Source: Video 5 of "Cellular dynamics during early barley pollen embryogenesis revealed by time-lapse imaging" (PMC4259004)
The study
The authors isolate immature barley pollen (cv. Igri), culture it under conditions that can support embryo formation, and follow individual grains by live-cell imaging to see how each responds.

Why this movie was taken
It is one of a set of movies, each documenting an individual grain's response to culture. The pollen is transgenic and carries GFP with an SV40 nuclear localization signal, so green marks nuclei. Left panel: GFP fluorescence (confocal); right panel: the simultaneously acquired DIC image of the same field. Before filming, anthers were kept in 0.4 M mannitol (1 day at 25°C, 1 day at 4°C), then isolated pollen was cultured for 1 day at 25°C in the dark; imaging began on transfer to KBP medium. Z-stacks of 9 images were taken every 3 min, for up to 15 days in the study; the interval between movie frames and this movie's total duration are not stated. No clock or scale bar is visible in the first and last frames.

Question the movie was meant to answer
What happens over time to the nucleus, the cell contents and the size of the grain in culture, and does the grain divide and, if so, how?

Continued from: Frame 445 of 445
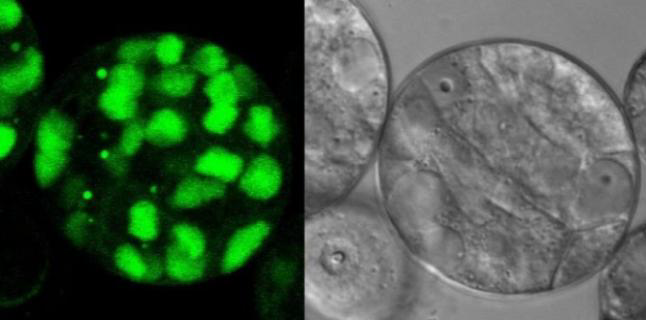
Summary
The barley grain draws on its haploid cell's capacity to divide, and NLS-GFP import reports each nuclear envelope opening and re-forming. Real times are unknown, so I give frames. The grain begins vacuolated with diffuse GFP, then regains one compact nucleus by about frame 17. It swells by roughly a third in diameter by 138, probably through water uptake. The first mitosis runs over 137–139. One daughter dims and stays single against the wall; the other divides at 168 and again at 191–193, giving four nuclei. A partition appears at 215, cytoplasm replaces most of the vacuole, and visible nuclei rise to ten by 241, about 12 by 267 and 27 by 395. Overlap makes these counts minimal, and the seven-nucleus fluorescence at 243 and 250 is a misplaced earlier image. Divisions drift out of step, with envelopes open for only about one to five frames before long nuclear regrowth. Diameter rises only about another tenth after 138, so late cleavage outpaces expansion. The exine stays closed to the end.

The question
Clearly for overall fate, partly for how the divisions work. The grain divides repeatedly, its vacuole gives way to cytoplasm, and it becomes a multinucleate, almost certainly multicellular structure (1, 138, 267, 395, 445). Diameter rises by about half overall, mostly before the first division. That division gives similar-sized nuclei at 138–139, but they differ within a few frames: the vegetative-like lineage proliferates while the generative-like nucleus apparently never divides. Individual mitoses show best at 137–139, 168–169, 191–194, 236–239, 245–248, 274–276, 303–305, 371–373 and 388–391. The movie does not resolve when each wall forms, the full lineage or the state of the nucleus in frame 1. It also ends before exine rupture or embryo patterning.

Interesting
1. The wall-side nucleus stays single yet is brighter by the 240s and sits in its own lens-shaped cell by 380. It may be a living, arrested generative cell that regains reporter expression. I am fairly confident of the arrest, less so of its identity. A generative-cell marker and EdU labelling would test both.

2. Diffuse GFP in frame 1 becomes one nucleus, later containing two nucleolus-like bodies (45, 101). Import recovers over about ten frames there, against one to five in the mitoses seen later, so slow recovery after starvation is the likelier reading. A failed mitosis or nuclear fusion, which could double the genome, is not excluded. Confidence is low. A histone reporter, an envelope marker and DNA-content measurement would decide.

3. Synchrony is lost step by step. Two sisters open one frame apart at 191–192, the next pair about two frames apart at 213–215 while their cousins wait until 245, three nuclei open together at 236 and two at 274, and later ones mostly open alone even beside intact neighbours (303, 382, 398). The loss begins about when partitions appear, so walls may isolate cytoplasmic cell-cycle signals. I am confident of the pattern, not the cause. Imaging membrane and cyclin reporters together, then blocking cytokinesis, would test whether synchrony persists without walls.

